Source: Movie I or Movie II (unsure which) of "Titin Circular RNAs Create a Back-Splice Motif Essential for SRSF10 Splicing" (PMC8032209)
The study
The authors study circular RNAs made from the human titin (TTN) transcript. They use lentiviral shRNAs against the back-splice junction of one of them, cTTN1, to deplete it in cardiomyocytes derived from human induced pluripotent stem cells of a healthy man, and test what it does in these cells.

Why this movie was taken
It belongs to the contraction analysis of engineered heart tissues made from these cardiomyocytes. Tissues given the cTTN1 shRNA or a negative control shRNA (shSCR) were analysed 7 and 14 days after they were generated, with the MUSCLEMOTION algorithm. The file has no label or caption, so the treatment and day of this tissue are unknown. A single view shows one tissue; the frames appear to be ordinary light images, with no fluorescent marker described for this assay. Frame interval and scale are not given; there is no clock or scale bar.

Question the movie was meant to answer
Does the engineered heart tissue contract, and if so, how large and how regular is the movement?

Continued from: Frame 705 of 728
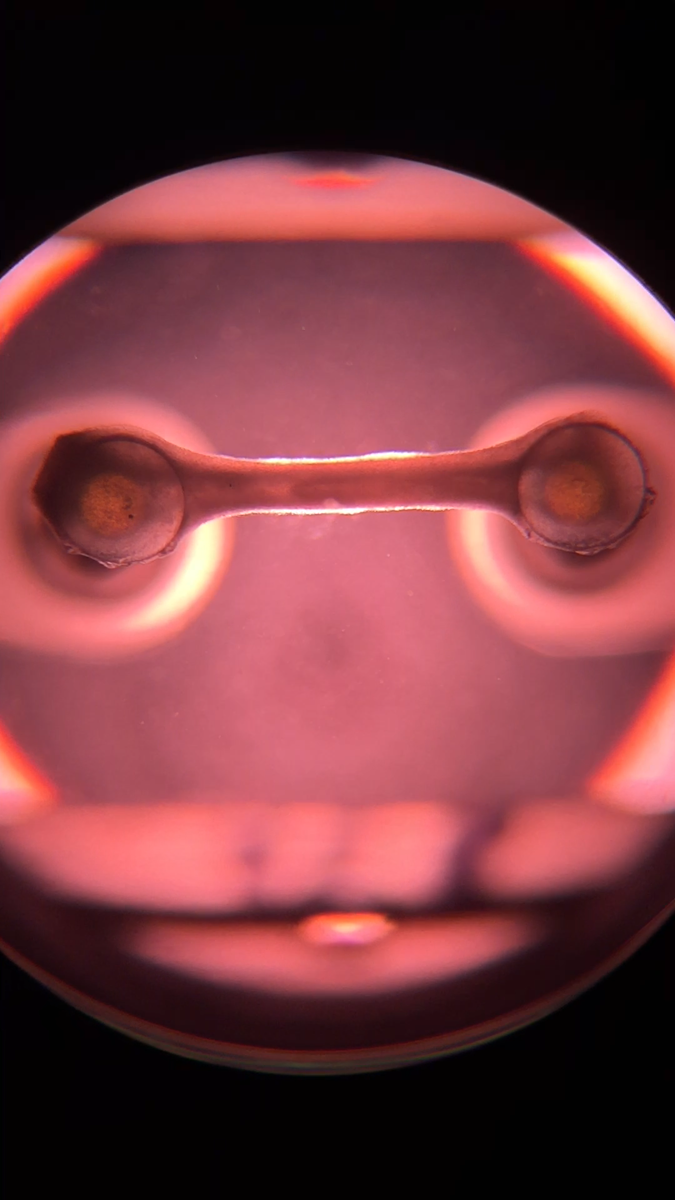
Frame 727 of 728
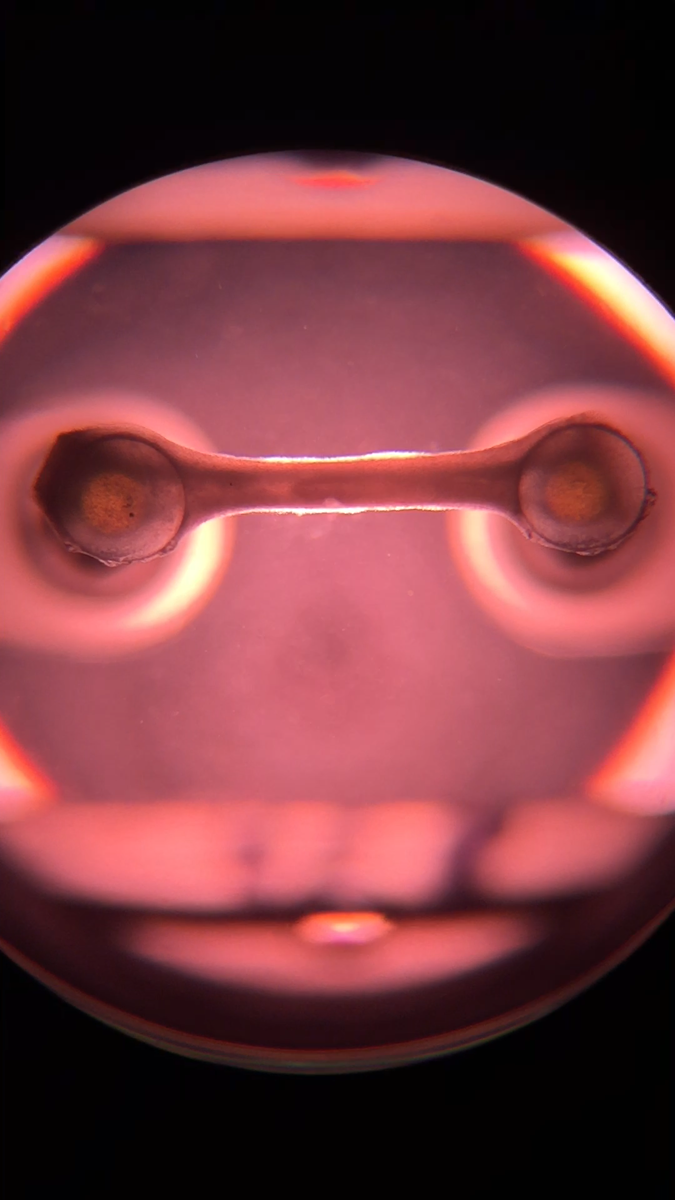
The muscle stays at rest to the end of the movie, and this pause is itself informative. The distance between the two ends stays constant to within about 0.1% of strip length. In the last few frames both ends shift the same way, as happens when the whole view moves, so this is not the start of a beat.

The last contraction began near frame 641, so the current onset-to-onset interval is already at least 86 frames, longer than any of the nine before it (56 to 82, average 69). The rest has lasted about 45 frames, also the longest. This makes fixed-rate pacing less likely. The later intervals tend to be longer, but the one before this was about 70, so a lasting slowdown is not established. Pacemaking cardiomyocytes probably reach threshold later this time, for reasons not visible here; cooling under the microscope is one guess.

Overall, this tissue contracts as a unit, shortening by about 11% each time. Twitch size stays nearly constant, varying by a few percent with the preceding rest, relaxation is complete, and timing is only moderately regular. Whether cTTN1 was depleted cannot be judged without a matched control.

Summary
This engineered heart muscle behaves as one coupled contractile unit pulling on two posts that bend and recoil. Probably an action potential spreads through the cardiomyocytes and raises calcium, and their sarcomeres shorten together; as calcium is cleared, the posts stretch the tissue back to rest.

The tissue contracts ten times, beginning near frames 20, 91, 151, 217, 293, 349, 416, 488, 570 and 641. Each twitch shortens the strip between the posts by 10.5 to 11.3%, reaching its peak about 15 frames after onset and relaxing over about 25. Between beats it returns to the same resting length to within about 0.2%, so no resting tension builds up.

Successive onsets lie about 56 to 82 frames apart, averaging 69, and no eleventh beat has begun by the end, at least 86 frames after the last onset. The later intervals tend to be longer, but an interval of about 70 falls among them and the tendency is too weak to call a trend.

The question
The movie answers this for movement. The tissue clearly contracts, and the size is nearly constant: peaks near frames 35, 105, 166, 231, 306, 366, 432, 503, 585 and 656 differ by about 2% (standard deviation). Both ends move in step.

Timing is only moderately regular, with intervals varying by about 11% (standard deviation) and no extra or doubled beats. Absolute rate, speed and force cannot be obtained without time, scale and post stiffness. The effect of cTTN1 is not answered, since treatment and day are unknown. The paper's other movie shows a tissue that shortens by only about 1.6%, with intervals varying by about 5%, so tissues in this study differ widely, but that one is unlabelled here too.

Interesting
1. The beat-to-beat variation in timing lies in the rest phase. Each twitch lasts about 38 to 42 frames, while the rests between them range from about 17 to 42. This suggests that pacemaker depolarisation varies while the twitch changes little, and argues against fixed-rate pacing. Beat-rate variability is a known property of spontaneously beating human stem-cell-derived cardiomyocytes (PMC6773847). I am fairly sure of the pattern, less so of its cause. Optical voltage mapping could show whether one focus wanders in rate or several compete; pacing should remove the variation.

2. Twitch size follows the preceding rest. The smallest contraction comes after the shortest rest and the largest after the longest, and the ranking holds closely across the nine beats with a known rest (rank correlation 0.93), although the whole range is only about 7%. Longer rest probably lets calcium stores refill or calcium channels recover. This is not expected of every engineered tissue: potentiation after rest is usually absent in those not trained by electrical stimulation (PMC10523579), and flat or inverse force-frequency relations have been reported (PMC10352809, PMC6294072). I am fairly sure of the pattern in this tissue, not of its mechanism. Paced rest-interval tests with caffeine-releasable calcium measurements would check it.

3. Relaxation is slower than shortening in all ten beats and ends in a slow tail. Some twitches, clearest in the two near frames 366 and 432, also pause part-way through relaxation, with a matching slowdown while shortening. These two followed short rests, so late or weak recruitment of incompletely recovered cells is one guess. I am moderately sure of the shape; simultaneous calcium and force recording would show whether the pause is in calcium or in mechanics.

